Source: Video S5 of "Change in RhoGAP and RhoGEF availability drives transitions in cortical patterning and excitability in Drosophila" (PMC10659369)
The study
The authors change the levels of proteins that switch the small GTPase RhoA on (RhoGEFs) or off (RhoGAPs) in Drosophila egg chambers and early embryos, and examine actomyosin at the cell cortex.

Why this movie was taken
It compares living embryos, around the time of gastrulation, with different levels of RhoGEF2 (activates RhoA) and C-GAP (inactivates RhoA). Top row, left to right: wild type, C-GAP overexpression (C-GAP-OE), RhoGEF2 overexpression (RhoGEF2-OE). Bottom row: two embryos overexpressing both (double-OE). Green is myosin, magenta is membranes. Confocal imaging of presumptive mesoderm cells on the ventral side; whether these are projections or single sections is not stated. Scale bars 20 µm, and magnification differs between panels. Clocks are min:sec; time steps differ between panels, roughly 7 to 18 s. Panels end at different times and then go black.

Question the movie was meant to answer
How do myosin distribution and dynamics, and the shapes of the cells, compare over time between these genotypes?

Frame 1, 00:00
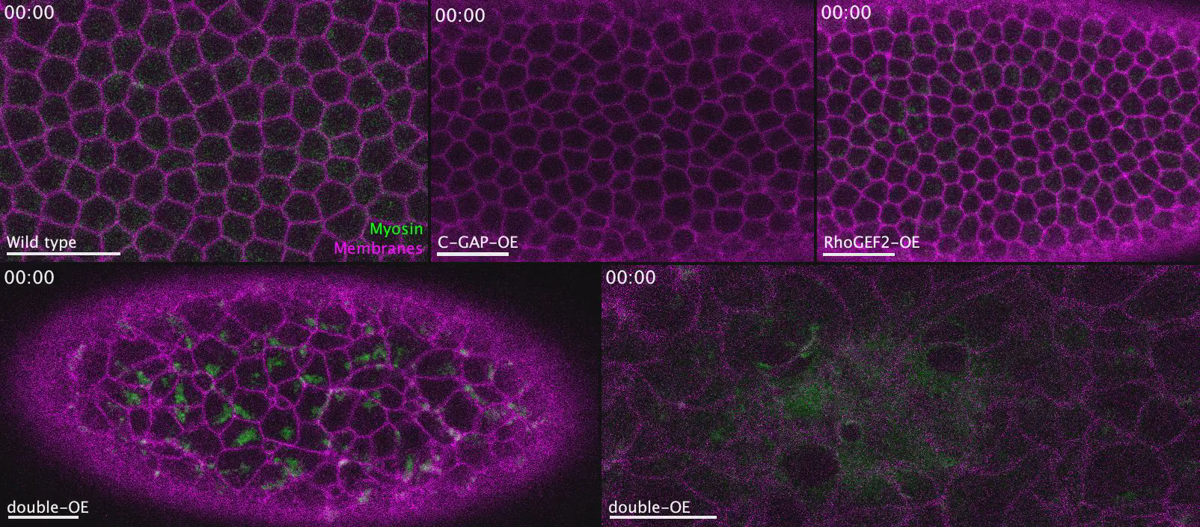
The ventral cells of the early fly embryo form a single epithelial sheet that will normally fold inward as mesoderm. In wild type, the transcription factors Twist and Snail act through GPCR signalling to recruit RhoGEF2 to the apical surface, where it loads RhoA with GTP. Active RhoA drives actin assembly through the formin Diaphanous and myosin activation through Rho kinase. C-GAP promotes GTP hydrolysis, switching RhoA off, and this turnover lets myosin assemble and disassemble in pulses that shrink the cell apices. The experiment shifts either side of this cycle, or speeds up both at once.

The three top-row sheets appear not yet to have started constricting: their cells are fairly regular polygons, with only faint, diffuse myosin in wild type, a few weak patches with extra RhoGEF2, and almost none with extra C-GAP. Both double-OE embryos are already abnormal. In the first, cells vary widely in size and shape, and myosin sits in discrete patches, many off-centre or against junctions, so contractility is already active but uneven between cells. In the second, myosin spreads as a broad haze around dark round gaps, among large cells with weak outlines; earlier defects in cellularization could probably contribute. Because starting stages may differ, equal clock times need not mean equal developmental age.

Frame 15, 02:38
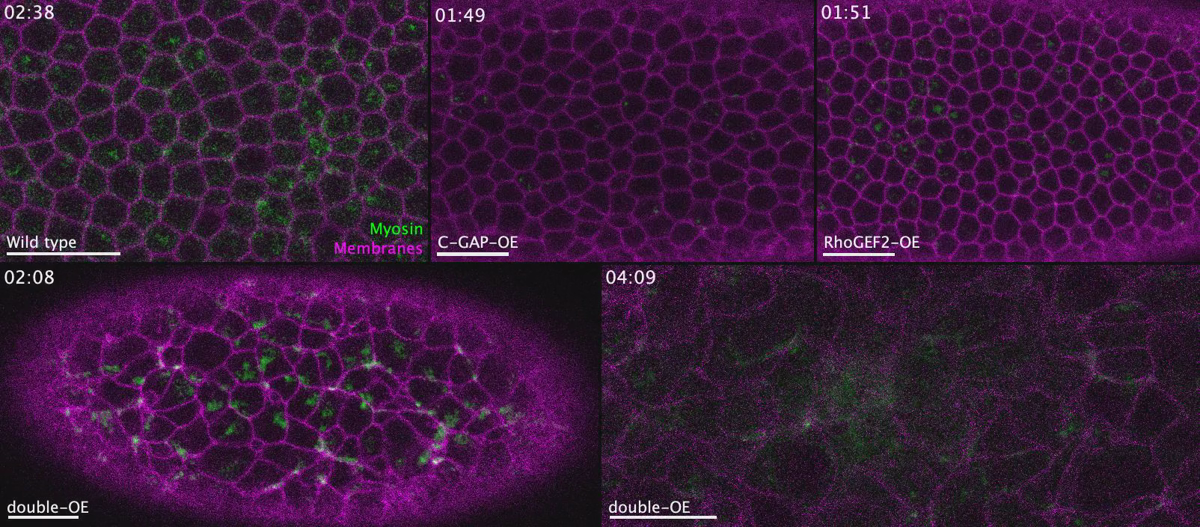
Wild-type mesoderm cells are now switching on apical contractility: the faint myosin condenses over about two and a half minutes into clusters within many apices, although outlines have barely shrunk. This fits RhoA activity crossing the threshold for actomyosin assembly before enough tension builds to pull junctions inward. With extra C-GAP, only tiny, short-lived specks form, as expected if RhoA is inactivated too soon for networks to grow. With extra RhoGEF2, small clusters appear in scattered cells without clear constriction, possibly because this embryo is still at an early stage.

In the first double-OE embryo, myosin patches do not just flicker but travel: within about half a minute a patch typically leaves its place and myosin appears 2 to 3 µm away, often against a junction or vertex. Cells deform, but the sheet does not constrict together; probably, strongly contracting cells stretch weaker neighbours. Small travelling waves of RhoA activity could explain this, though RhoA itself is not imaged. In the second, the central myosin haze regroups and weakens while the smaller dark gaps disappear, through closure or a shift in focus.

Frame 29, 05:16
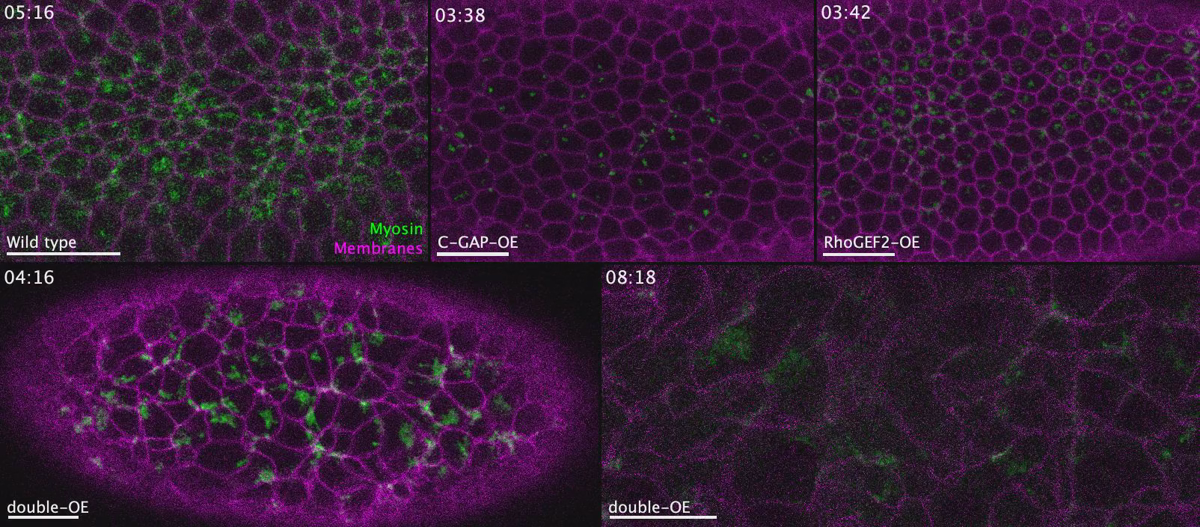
Wild-type mesoderm cells have moved from assembling myosin to pulling with it. Over about two and a half minutes myosin builds up in nearly all cells of a central band, whose apices shrink, while cells along one flank stretch toward it. Tension is therefore probably passing through adherens junctions and adding up across the sheet.

With extra C-GAP, myosin now gathers into small, compact foci in more cells, but outlines stay open. C-GAP thus limits network growth rather than blocking assembly, probably by confining active RhoA to brief, small zones. With extra RhoGEF2, clusters spread to many cells and some apices beneath them begin to narrow, supporting the idea that this embryo started early.

In the first double-OE embryo, large patches keep forming, shifting and dispersing, yet very large and tiny apices persist side by side: myosin is plentiful, but contraction is neither sustained nor coordinated. In the second, the central haze disperses, and separate patches later form in neighbouring large cells, suggesting reassembly rather than simple loss of myosin.

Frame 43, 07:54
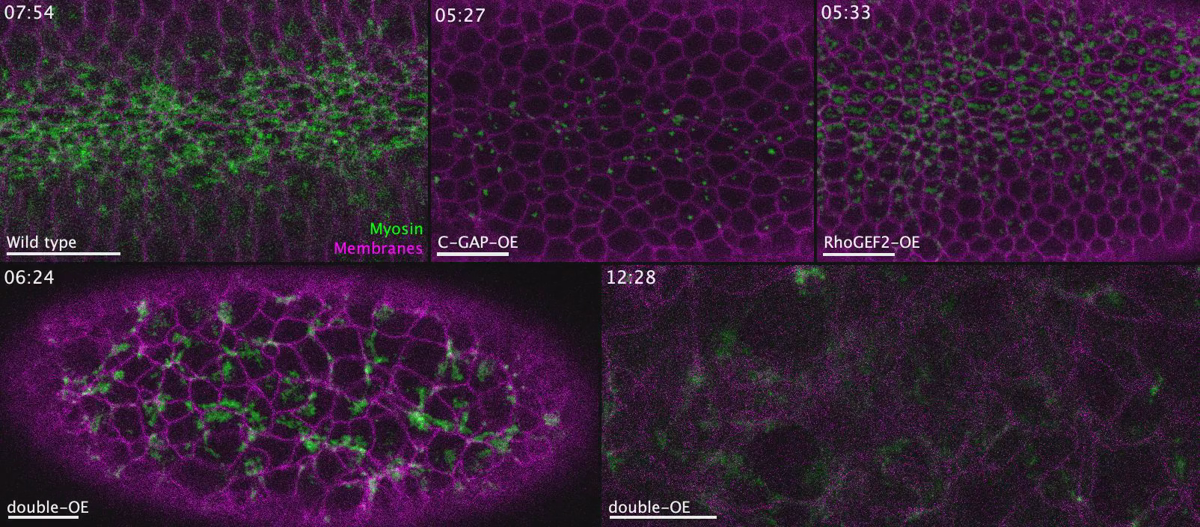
Wild-type mesoderm is now contracting as one mechanical unit. Over about two and a half minutes myosin, at first scattered over much of the sheet, gathers into a dense band about 17 µm wide, whose clusters join into a meshwork spanning many cells. Its apices flatten along the band, while cells on both flanks are drawn out toward it. The sheet thus shortens mainly across the band; in other work, resistance along the embryo's long axis explains this bias.

Extra RhoGEF2 now gives a similar sequence: myosin fills a broad band of narrowing apices, while cells along one flank stay open with little myosin, so regional control persists despite excess activator. With extra C-GAP, foci become somewhat more numerous but stay small and isolated, and apices remain open, probably because unconnected foci cannot transmit tension.

In the first double-OE embryo, arcs of myosin sweep along cell margins: over some 35 seconds one works its way around a large open apex, lying on both sides of the shared junctions. Large apices persist and no narrowing band forms. In the second, diffuse patches continue to form and disperse without organized constriction.

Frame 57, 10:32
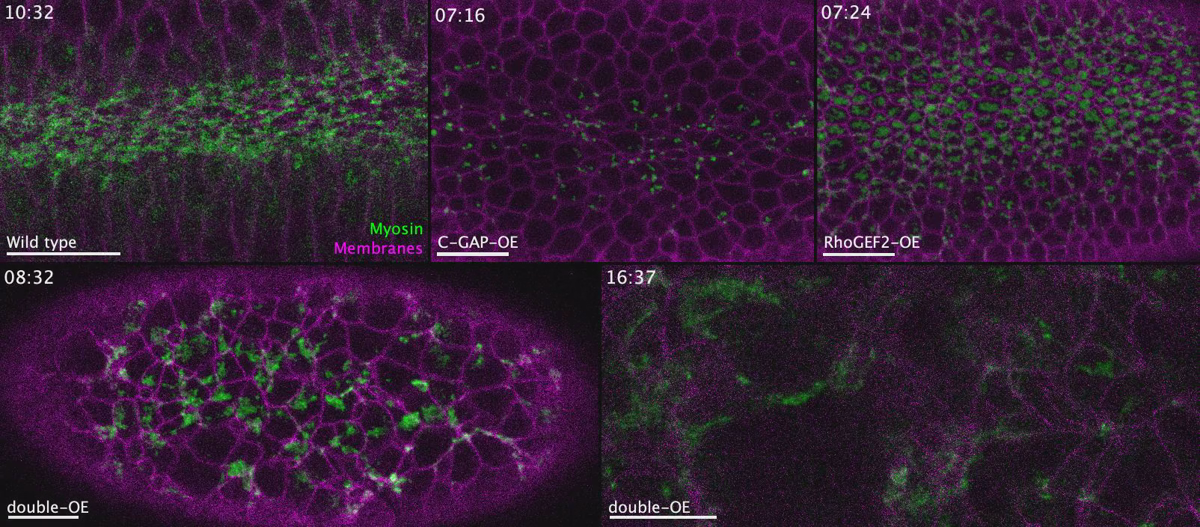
Wild-type contraction keeps deforming the surrounding sheet: the myosin band narrows further, by some 10 to 20%, while the flanking cells are drawn out toward it. Connected networks are probably sustaining tension between pulses.

With extra C-GAP, foci multiply and line up along a narrow midline strip where some apices flatten, while the cells around them remain open. Contraction therefore seems weakened and delayed rather than absent. With extra RhoGEF2, larger myosin patches fill nearly every apex of a broad band, and cells on its open flank begin to elongate toward it, so the extra activator still permits coordinated pulling.

In the first double-OE embryo, patches keep travelling and dispersing within tens of seconds; some junctions draw into myosin-rich star-shaped vertices, but large apices persist nearby, consistent with local tugging without a stable shared direction. In the second, two dark areas widen and come to share a thin boundary; the lower one, a round gap present since the start, roughly triples from about 170 µm² in three minutes. Membrane along that boundary weakens even as curved myosin strands assemble on it, while a separate myosin band sweeps across the upper area. The cells there are probably being stretched to the point of tearing, though tissue sinking out of focus could contribute.

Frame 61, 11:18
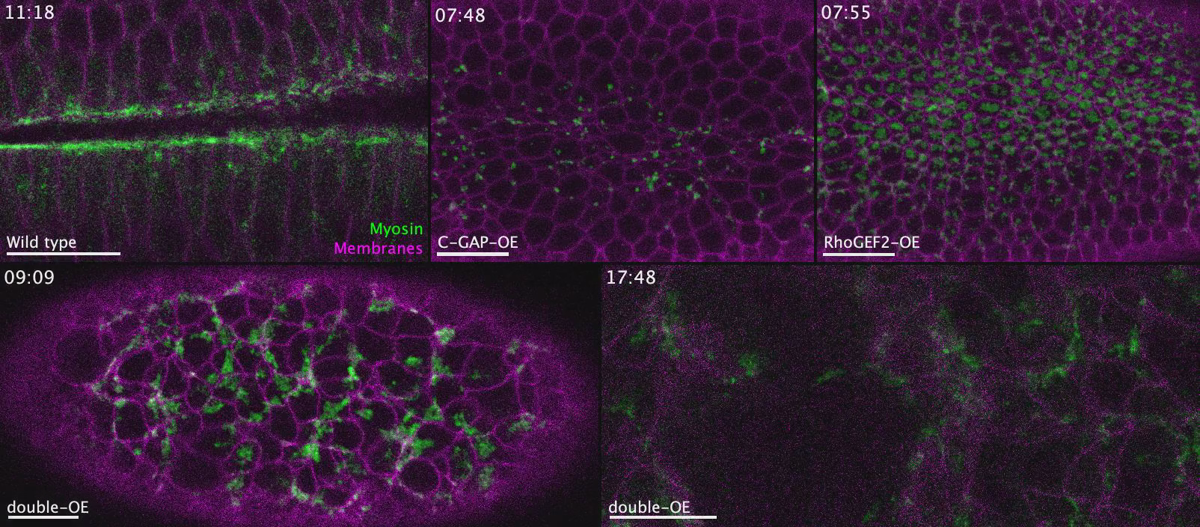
The wild-type sheet now folds: after several minutes of gradual contraction, a furrow opens in about 35 seconds. A dark cleft appears at one end of the myosin band, a second opening follows at the other end of the view, and the two join along the midline, leaving myosin on both furrow walls. The central apices have probably sunk below the imaged plane, so the dark centre need not mean myosin loss. The abruptness suggests that accumulated apical tension tips the sheet into buckling, as others infer from smooth myosin rise but sudden furrowing (PMC9187723); changes in cell length at depth may also help.

With extra C-GAP, sparse foci come and go without further narrowing over these 32 seconds. With extra RhoGEF2, myosin stays dense across the constricting band, but no furrow has opened.

In the first double-OE embryo, myosin shifts toward junctions, outlining several rounded, open apices, so it pulls around cells without shrinking them together. In the second, the boundary between the two dark areas gives way: its membrane can no longer be told from the dark surroundings by 17:12 and its myosin strand falls into fragments, so the two areas merge. Cells there are probably tearing apart, while a myosin band reaches the upper margin.

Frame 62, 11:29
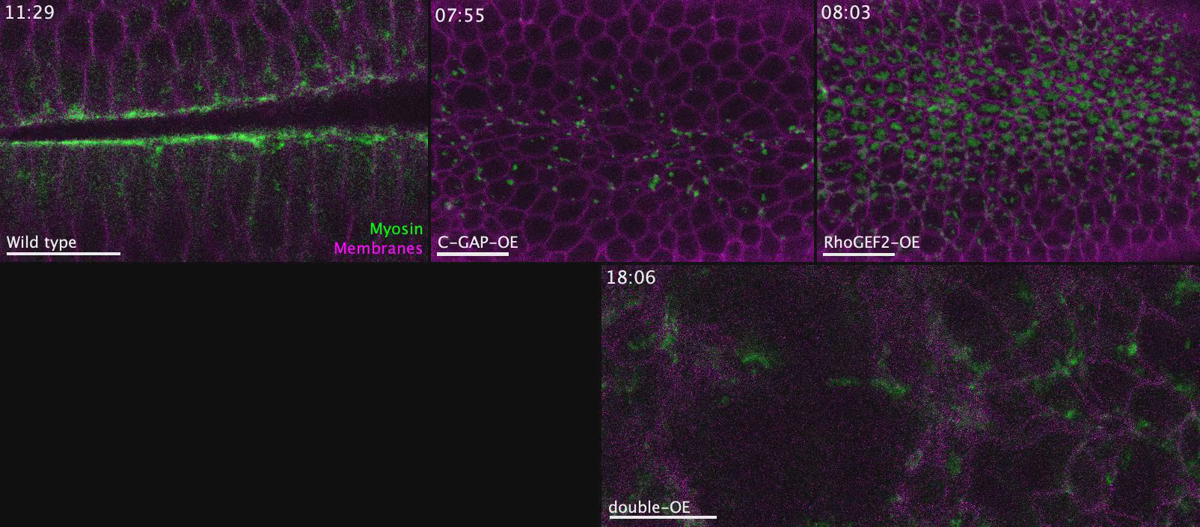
Wild-type mesoderm keeps sinking inward within 11 seconds of the last view. The cleft widens and clears at the end where a broad myosin meshwork had remained on one wall, while the walls draw closer at the opposite end, where it first appeared. The fold is therefore progressing unevenly along the midline: newly internalizing apices are probably leaving the imaged plane at one end as flanking cells converge at the other. Myosin still lines both walls, so contractile tension probably persists during invagination.

Over 7 to 8 seconds, the C-GAP and RhoGEF2 sheets change little: the former keeps small foci over mostly open apices, the latter dense myosin without a furrow.

The first double-OE recording has ended, with no furrow by 09:09. In the second, a short myosin patch at the edge of the dark area becomes a longer strand within 18 seconds, while patches in nearby cells redistribute. Networks thus still assemble quickly, but without shared constriction.

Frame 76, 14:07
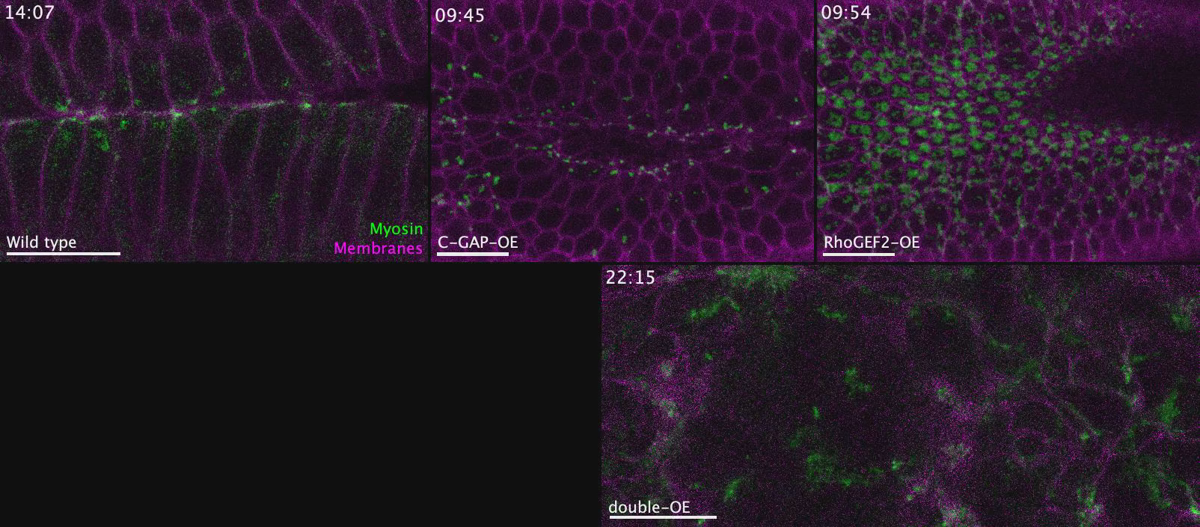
Wild-type mesoderm is now largely internalized: over about two and a half minutes the cleft closes progressively from one end, bringing the flanking cells together at a thin midline seam, with a small opening left at the far end. Little myosin remains there, probably because the contracted apices now lie below the imaged plane, although disassembly could contribute.

Both single overexpressions also begin to fold. With extra RhoGEF2, a depression appears at one end of the myosin band by about 08:30 and spreads along it as a broad wedge, while cells ahead keep dense apical myosin. With extra C-GAP, foci converge near the midline, then separate within about 16 seconds into two rows around a darker strip. This suggests a shallow furrow, so weak, sparse contraction can apparently still accumulate enough force to bend the sheet.

In the second double-OE embryo, myosin crosses the merged dark area as travelling bands. One spreads to the upper margin by 19:35; the next starts at a lobe on the side margin near 20:46, opens into a ring and moves the same way at roughly 0.2 µm per second. At least some cortex therefore remains there, although cell boundaries have gone. No furrow forms.

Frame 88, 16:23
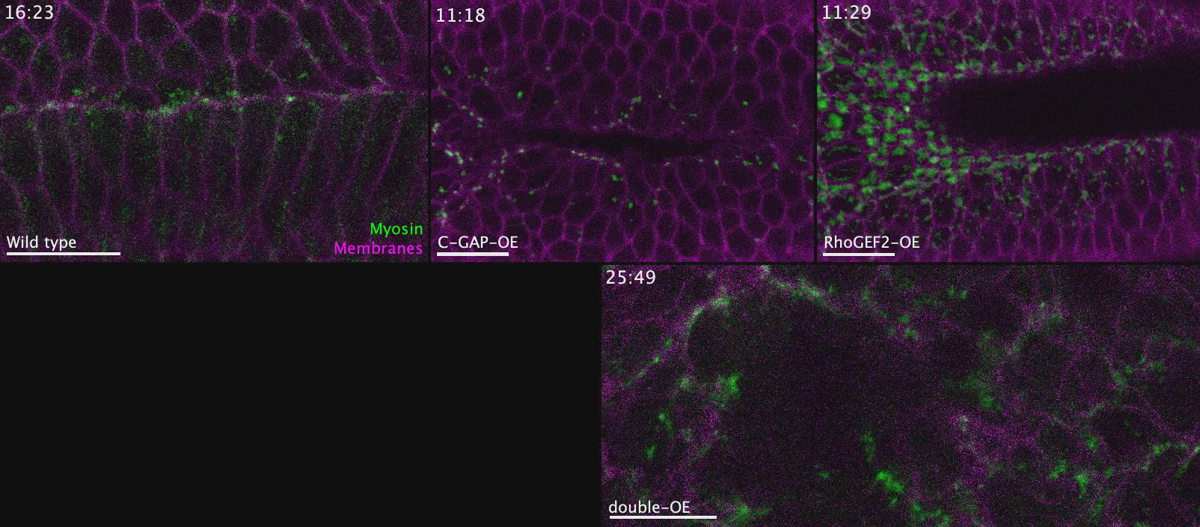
Wild-type mesoderm finishes closing at the far end of the seam by about 16:00, while the sheet beside it relaxes: on one flank, stretched cells shorten into compact polygons, whereas cells opposite remain elongated. Pull on that flank has probably eased as contracted apices sank out of the imaged plane. Myosin at the seam stays low and patchy without fading further.

With extra C-GAP, the broad, shallow furrow tightens into a narrow, dark slit some 30 to 40 µm long as its walls converge, and the rows of foci thin, either carried inward or disassembled. Sparse contraction has thus sustained a real, if small, furrow. With extra RhoGEF2, the furrow advances some 35 µm along the band in 95 seconds, as densely myosin-filled apices reach its tip and drop from view; its older end narrows while still gaping.

In the second double-OE embryo, another myosin band starts near the side lobe at about 24:00, broadens into a front and reaches the upper margin by 25:31, leaving curved strands along that edge. Such bands now recur every two and a half to three and a half minutes over the same cortex. This behaviour fits excitable, travelling waves of RhoA activity, although only myosin is seen, and no fold follows.

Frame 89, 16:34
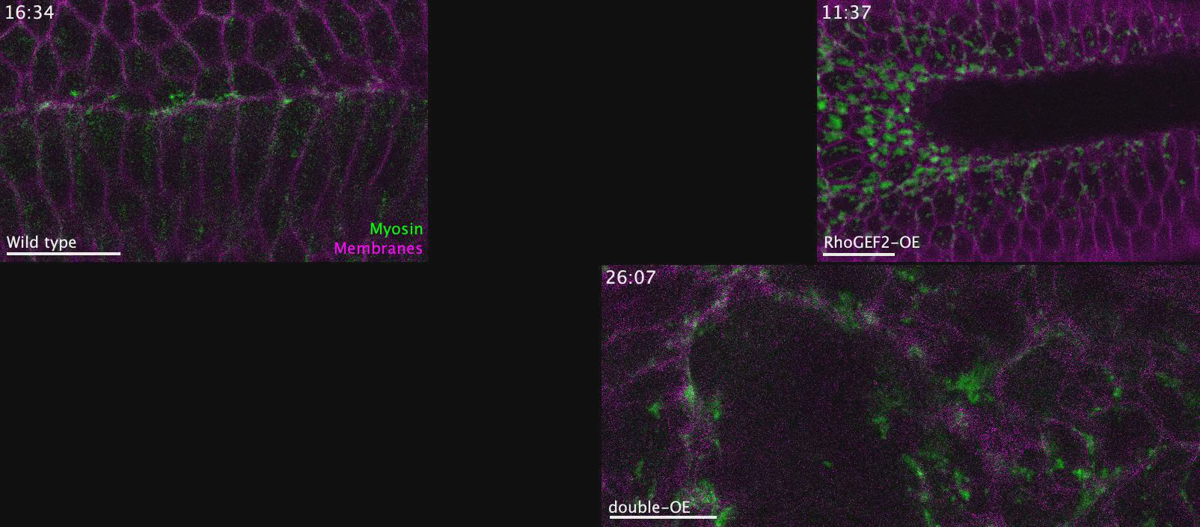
With extra RhoGEF2, the mesoderm keeps folding from one end: within 8 seconds the furrow tip moves a few micrometres further into the myosin-dense band and its walls draw slightly closer. The apices ahead still hold strong myosin, so the part of the sheet yet to fold is probably still under tension. Wild-type mesoderm stays closed at its seam over 11 seconds, with only faint residual myosin and unchanged flanking cells.

The C-GAP recording has ended at 11:18 with its narrow furrow still open, so whether that fold would have closed is unknown.

In the second double-OE embryo, myosin patches over the dark area fade within 18 seconds, while others appear along its margins and strengthen in neighbouring cells. Some may have moved rather than reassembled; the time step is too coarse to tell. Contractility therefore remains strong but short-lived in place, and at 26 minutes still produces no fold.

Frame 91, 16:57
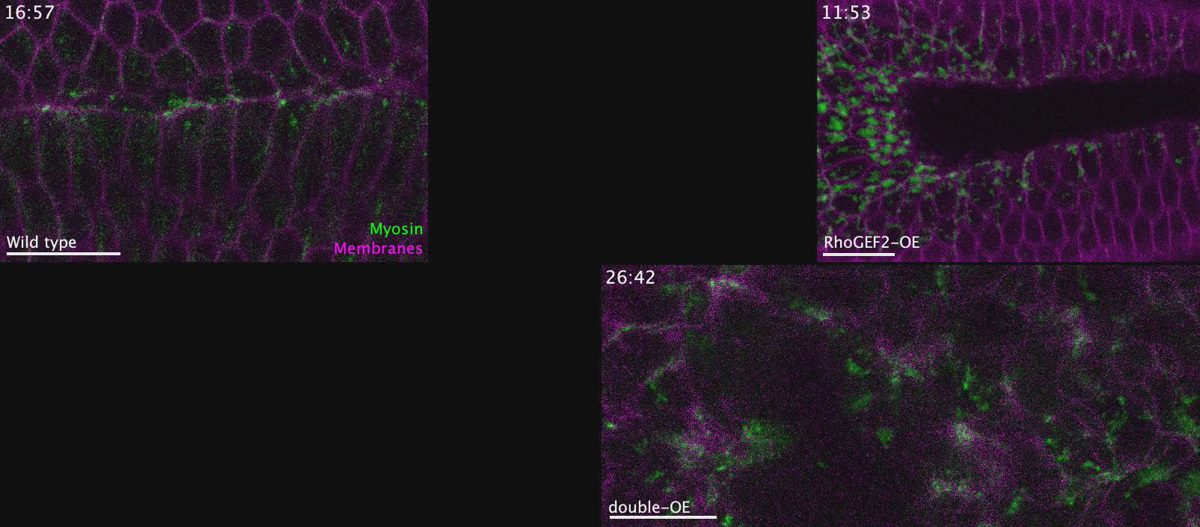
With extra RhoGEF2, invagination keeps advancing along the mesoderm: in 16 seconds the furrow tip moves about 7 µm into the myosin-dense band, and the older end narrows as its walls converge. Myosin thins along those walls, carried below the imaged plane or disassembled, but stays strong in apices ahead of the tip. Force therefore probably remains concentrated where the sheet has yet to fold. Wild-type mesoderm stays closed, with little change at its seam.

In the second double-OE embryo, a myosin-rich, membrane-lined lobe pushes into the dark area within 17 seconds, at the same part of the side margin where myosin bands set off near 20:46 and 24:00. Another wave is probably starting there, so this margin may act as a recurring source, its cortex contracting or bulging each time. A curved strand on the opposite margin disperses, while nearby haze gives way to compact clumps. One small clump over the dark area persists throughout with only slight movement, so myosin is not uniformly short-lived, and these changes are not simply tissue drift. Contractile activity remodels the margin locally without organizing a fold.

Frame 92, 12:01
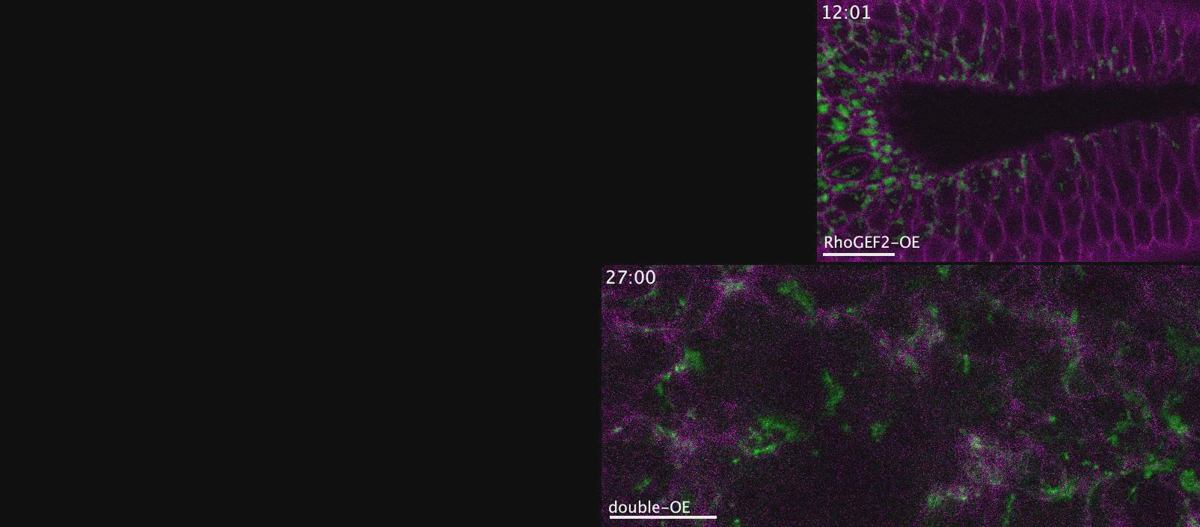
With extra RhoGEF2, the mesoderm is still folding progressively. Within 8 seconds the furrow tip moves roughly 4 µm further into the myosin-dense band, and the walls draw closer at the older end. Apices ahead of the tip keep strong myosin while the walls carry only sparse clusters, so contraction probably still leads the fold, with closure following behind it. The wild-type recording has ended with its midline seam closed and faint myosin remaining there.

In the second double-OE embryo, myosin reorganizes again within 18 seconds. The broad patch on the lobe becomes a ragged, partly hollow cluster, much like the ring that spread from the same margin at 21:04, so this is probably an early wave rather than simple local contraction. Clumps across the dark area give way to a short strand nearby, and a new patch strengthens on a neighbouring margin. The small persistent clump barely moves, so these changes are again not simple tissue drift. At 27 minutes, abundant myosin still builds no continuous contractile band or furrow.

